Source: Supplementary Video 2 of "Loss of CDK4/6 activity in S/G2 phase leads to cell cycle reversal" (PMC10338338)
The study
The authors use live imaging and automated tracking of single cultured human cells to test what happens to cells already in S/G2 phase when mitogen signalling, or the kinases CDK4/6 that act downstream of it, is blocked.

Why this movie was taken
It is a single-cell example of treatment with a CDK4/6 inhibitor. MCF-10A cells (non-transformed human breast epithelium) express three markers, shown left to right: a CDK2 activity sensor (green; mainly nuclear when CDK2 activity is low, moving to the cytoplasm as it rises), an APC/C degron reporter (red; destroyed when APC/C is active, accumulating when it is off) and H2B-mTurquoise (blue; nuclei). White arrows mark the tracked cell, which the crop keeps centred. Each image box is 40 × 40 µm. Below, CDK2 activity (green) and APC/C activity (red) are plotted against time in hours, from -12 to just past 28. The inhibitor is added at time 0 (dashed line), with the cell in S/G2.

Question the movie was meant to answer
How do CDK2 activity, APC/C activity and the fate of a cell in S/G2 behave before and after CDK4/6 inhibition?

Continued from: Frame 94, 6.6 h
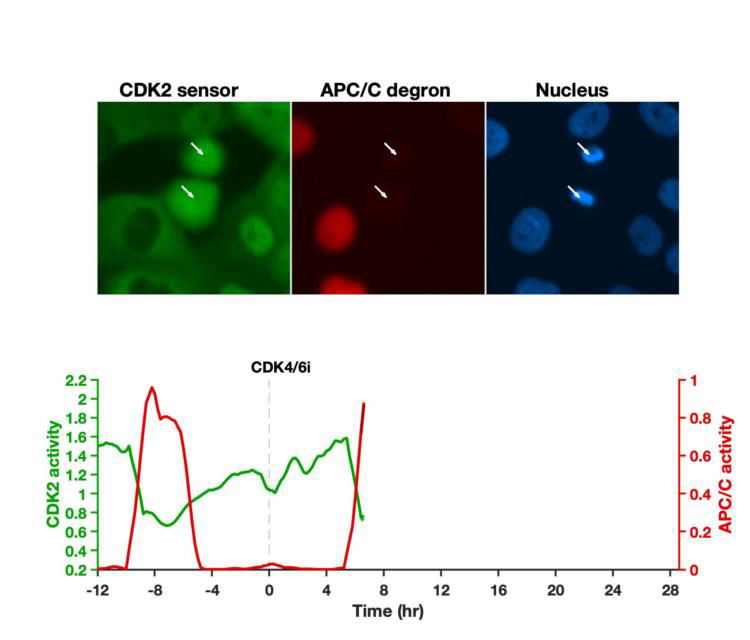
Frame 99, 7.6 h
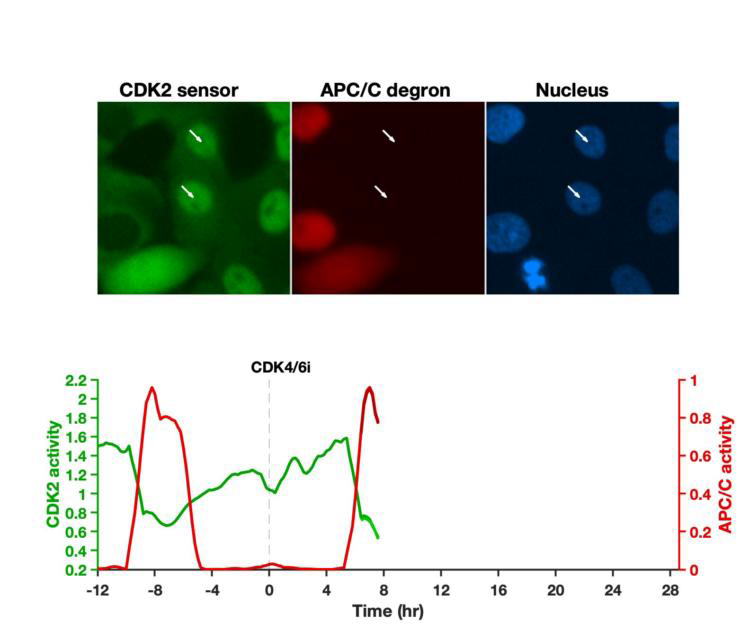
Both daughters have rebuilt interphase nuclei and are dropping into G1 with less CDK2 activity than their mother had as a newborn. As they flatten and respread, their chromatin loosens into smooth ovals. The CDK2 sensor starts gathering in one nucleus by about 7.2 h and is concentrated in both by 7.6 h, so the envelopes have resealed and the plotted value is interpretable again. It reads about 0.53 in the nearly overlapping sister traces, already below the mother's minimum of 0.66. With CDK4/6 blocked, Rb is probably staying unphosphorylated and cyclin E low, but newborn cells dip anyway, so arrest depends on whether CDK2 recovers.

The degron stays undetectable, so the plotted APC/C slip from 0.95 to 0.78 is unlikely to be inactivation; the mother's trace slipped similarly in G1.

A degron-rich neighbour enters mitosis, its chromatin coarsening at 7.4 h and its chromosomes condensed, with degron spread through the cell, at 7.6 h. S/G2 cells are still reaching mitosis without CDK4/6.

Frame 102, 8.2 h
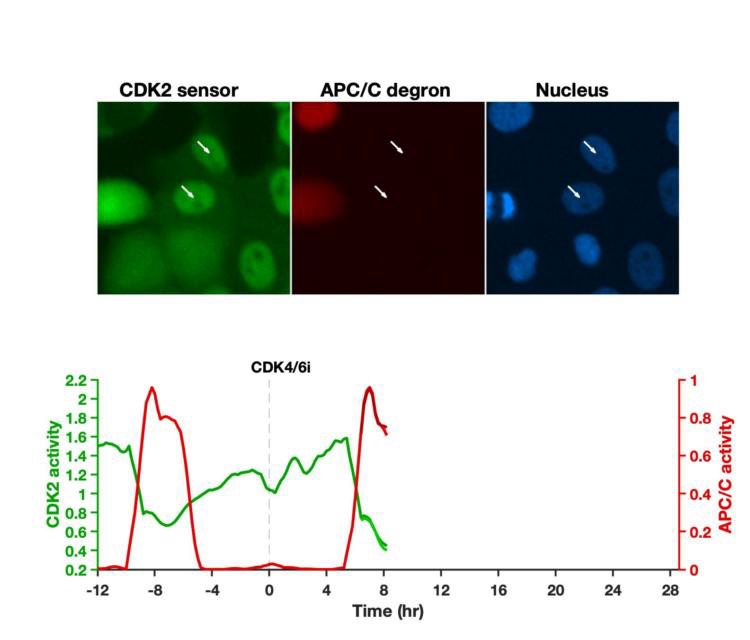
Both daughters keep losing CDK2 activity at the age when their mother was already turning back up. She reached her low of 0.66 about 1.6 h after birth. At a similar age, these sisters have fallen from 0.53 to about 0.40-0.45 and are only beginning to slow. The CDK2 sensor fills both nuclei, leaving dark gaps that are probably re-forming nucleoli, while the cytoplasm is faint, so the images support the trace. Without CDK4/6, Rb is probably unphosphorylated and E2F is not renewing cyclin E; p21 could also contribute. A delayed recovery remains possible.

The degron stays undetectable and plotted APC/C levels off near 0.7-0.75, strengthening the view that its earlier slip was not inactivation.

Two degron-rich neighbours show that mitosis still proceeds under the drug. One goes from plate to separated chromosomes to decondensing daughters, losing its degron; another starts mitosis by 7.8 h and is in anaphase by 8.2 h, with degron still present.

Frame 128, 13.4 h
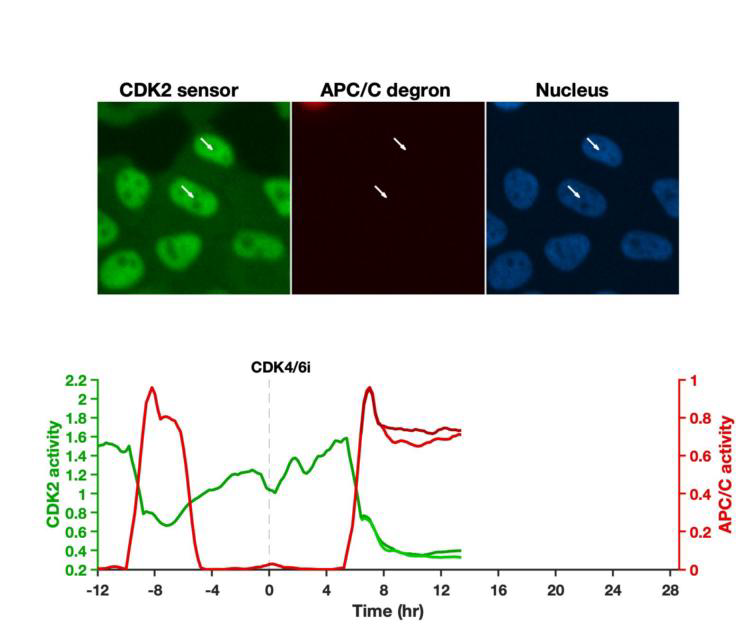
Both daughters have settled into a G1/G0-like arrest instead of starting another cycle. Their CDK2 decline slows after about 9 h and flattens near 0.35 by 10-11 h, with the sensor held in both nuclei. The degron stays undetectable, so APC/C, probably with Cdh1, remains active. At this age, nearly seven hours after birth, their mother had CDK2 near 1.2 and had kept APC/C off for almost three hours, so a merely delayed recovery is now much less likely. One sister's CDK2 edges up from about 0.35 to 0.40 by 13 h while the other settles near 0.33, too small a difference to suggest re-entry.

Unphosphorylated Rb is probably keeping E2F silent, so neither cyclin E nor Emi1 builds up. Neighbours born around 8 h likewise gather the sensor into their nuclei by about 10 h, keep it there and stay degron-free, pointing to a shared drug effect, although crowding could contribute. A degron-positive nucleus remains at the edge of the field, so at least one cell still has APC/C off.

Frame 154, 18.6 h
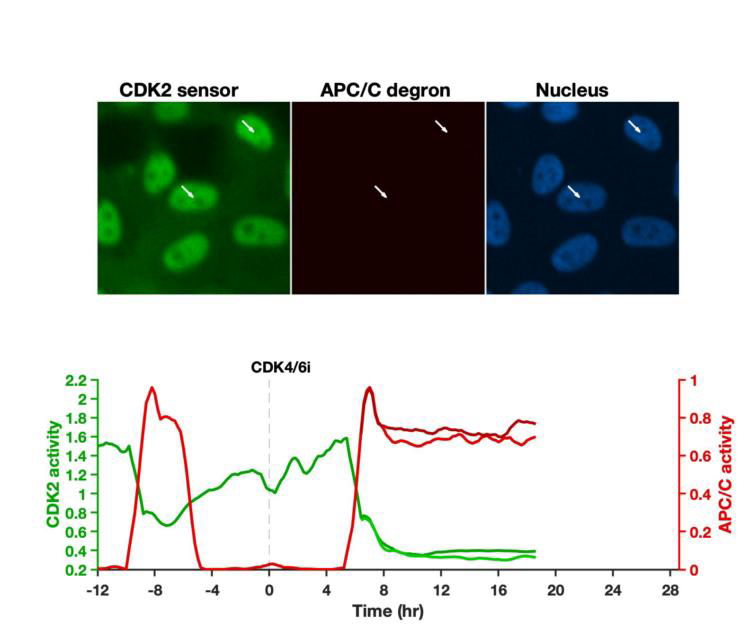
Both daughters hold their G1/G0-like arrest for another five hours, showing a stable state rather than a slow G1. Their CDK2 stays flat near 0.40 and 0.33, with the sensor retained in both nuclei, so the earlier small rise in one sister did not lead to re-entry. At this age, about 12 hours after birth, their mother was in S/G2 with CDK2 near 1.3. Low CDK2 and active APC/C-Cdh1 probably reinforce each other, because unphosphorylated Rb limits cyclin E and Emi1 while APC/C destroys cyclin A. The plotted APC/C step to about 0.78 in one sister has no visible degron change behind it.

The sisters also migrate apart, from about 11 to 18 µm, so they remain motile, and crowding looks less likely as the cause.

The degron-positive cell at the edge enters mitosis, still reaching it after 14 h of drug: by 14.0-14.2 h its chromatin is compact and bright and its degron has spread, and by 14.6 h the degron is gone and separate nuclei appear there, so it has probably divided. No degron-positive cell remains in view.

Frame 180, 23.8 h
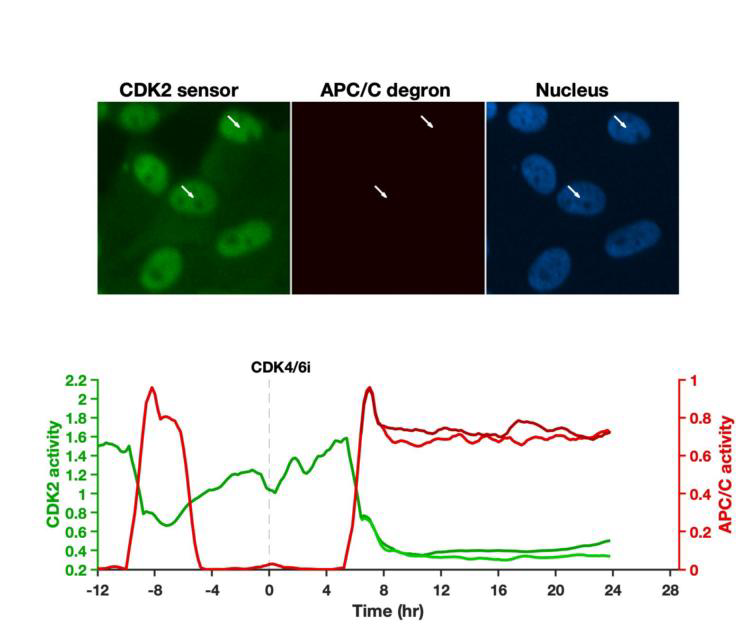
Both daughters remain in a G1/G0-like arrest, but one may be starting to drift out of its deepest low-CDK2 state. Its CDK2 climbs from about 0.40 to 0.50 after roughly 20 h, while its sister stays near 0.35, so my view that the arrest was stable now needs softening for one cell. The central daughter is probably the riser, because its nucleus stands out less from its cytoplasm in the CDK2 sensor.

The rise is only about 0.03 per hour, several-fold slower than their mother's early recovery, and still below even her G1 minimum. Leaky CDK4/6 inhibition or slow cyclin E-CDK2 phosphorylation of Rb could cause it. Sensor signal has dimmed in every nucleus, so background could contribute, although the flat sister argues against a purely global artefact.

APC/C stays on in both, near 0.72 with no visible degron, so neither has reached the switch their mother threw at CDK2 of about 0.8-1.0. Neighbours also remain degron-free with nuclear sensor.

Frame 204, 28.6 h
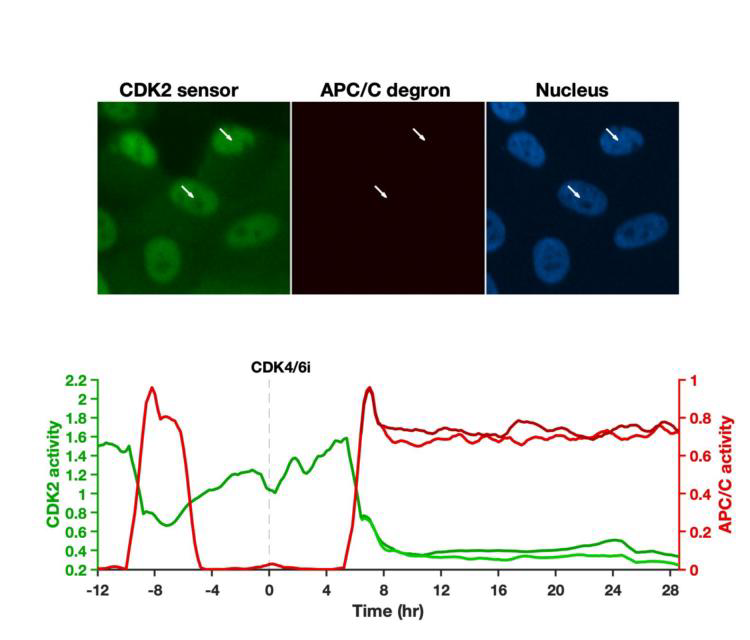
Both daughters finish the movie in a G1/G0-like arrest. The one that was drifting upward stops short of re-entry: its plotted CDK2 peaks near 0.51 at about 24 h, drops to about 0.38 by 26 h and ends near 0.34, while its sister falls from about 0.35 to 0.25. The images show much less of that fall. The central daughter's cytoplasm-to-nucleus sensor ratio peaks at 24-25 h and then eases by less than a tenth, and its sister's stays flat, so the shared drop in the traces is probably measurement against a dimming sensor rather than deeper arrest. The small drift has levelled off without clearly reversing.

Neither nucleus gains degron and APC/C stays near 0.7-0.78, probably with Cdh1 preventing cyclin A build-up while Rb stays unphosphorylated. The sisters are now 22 h old; their mother went from birth to division in about 15 h, and daughters in the study's vehicle-treated movie turned APC/C off within about 4.5 h and divided at 14-15 h.

This S/G2 cell therefore divided without CDK4/6, and its daughters did not re-enter the cycle. Whether CDK2 was truly self-sustaining, or mitosis simply arrived before it decayed, remains open from this cell alone; cells treated further from mitosis would test that.

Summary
Mitogens act through CDK4/6 to phosphorylate Rb, releasing E2F to supply the cyclins that activate CDK2 and the Emi1 that helps restrain APC/C-Cdh1. In this movie, a G2 cell divides before the drug (mitosis from -9.2 h, chromatid separation by -8.6 h). Its tracked daughter reaches a CDK2 low of 0.66 near -7 h, then recovers. The degron begins accumulating at about -5.5 h and plotted APC/C reaches zero by about -4.6 h.

After CDK4/6 inhibition at 0 h, this daughter keeps APC/C off while CDK2 climbs unevenly from about 1.0 to 1.58 at 5.4 h. Its chromosomes condense by 6.0 h, align and separate by 6.6 h, as the degron is destroyed. Its own two daughters concentrate the CDK2 sensor in their nuclei by 7.6 h. CDK2 flattens near 0.35 by 10-11 h, and both stay degron-free in a G1/G0-like state until 28.6 h, probably because Rb stays unphosphorylated. Several S/G2 neighbours also divide under the drug, one as late as about 14 h.

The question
The movie answers this clearly for one cell, but only partly for S/G2 cells generally. Before the drug, CDK2 rises and APC/C turns off (-6.0 to -0.2 h). Afterward, both states persist (2.6 to 5.2 h), the cell divides (6.0-6.6 h), and its daughters keep low CDK2 and active APC/C (7.6-28.6 h). Degron loss, rather than the traces that turn before it, times APC/C activation at mitosis. In the study's vehicle-treated movie, a cell divides at 6.2 h, and its daughters raise CDK2, turn APC/C off by about 10.7 h and divide at 20-21 h, so the daughters' arrest here fits a drug effect.

The movie does not prove that CDK2 became independent of CDK4/6: mitosis may have arrived before E2F products decayed. A companion inhibitor movie favours that second reading. That MCF-10A cell was treated only about an hour after APC/C turned off; its CDK2 rose to about 1.75, fell from about 6.5 h, and its degron vanished from an intact, undivided nucleus by about 15 h. How far a cell is from mitosis when CDK4/6 is lost may therefore decide its fate, although each movie follows one lineage.

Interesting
1. The daughters reach lower CDK2 than untreated newborns (about 0.53 an hour after birth and still falling; their mother's minimum was 0.66 and vehicle-treated daughters' were about 0.60 and 0.73). Drug exposure in the mother's S/G2 may reduce the Rb phosphorylation or cyclin E they inherit; in other work, losing mitogen signals in the mother's cycle lowers Rb phosphorylation and S-phase entry in her daughters (PMC7736809). CDK4/6 inhibitors also release p21 that can inhibit CDK2 directly (PMC8184839). The difference is clear, the cause uncertain. Adding inhibitor in G2 versus immediately after mitosis, then staining newborns for phospho-Rb, cyclin E and p21, would test it.

2. CDK2 dips from about 1.25 to 1.0 around drug addition, then rises past its earlier peak. The sensor images change abruptly at time 0, when the nucleus shrinks and all markers jump, and recover within about an hour; the trace's earlier start is probably smoothing. The vehicle-treated cell shows the same dip, so a response to handling or medium change, not CDK4/6 loss, is the likely cause, with good confidence. Whether CDK2 itself falls briefly or only the sensor's distribution shifts is unknown. Medium-only additions, unsmoothed traces and a non-phosphorylatable sensor would separate these.

3. One sister's CDK2 drifts to 0.51 near 24 h. The images support the drift but show little of the later fall in the traces, which may come from the dimming sensor. The companion inhibitor-treated cell drifts similarly, from about 0.34 to 0.47, without re-entering. This could be slow leakage out of arrest, but confidence is low. Longer imaging, drug washout and a non-phosphorylatable sensor control would distinguish these.

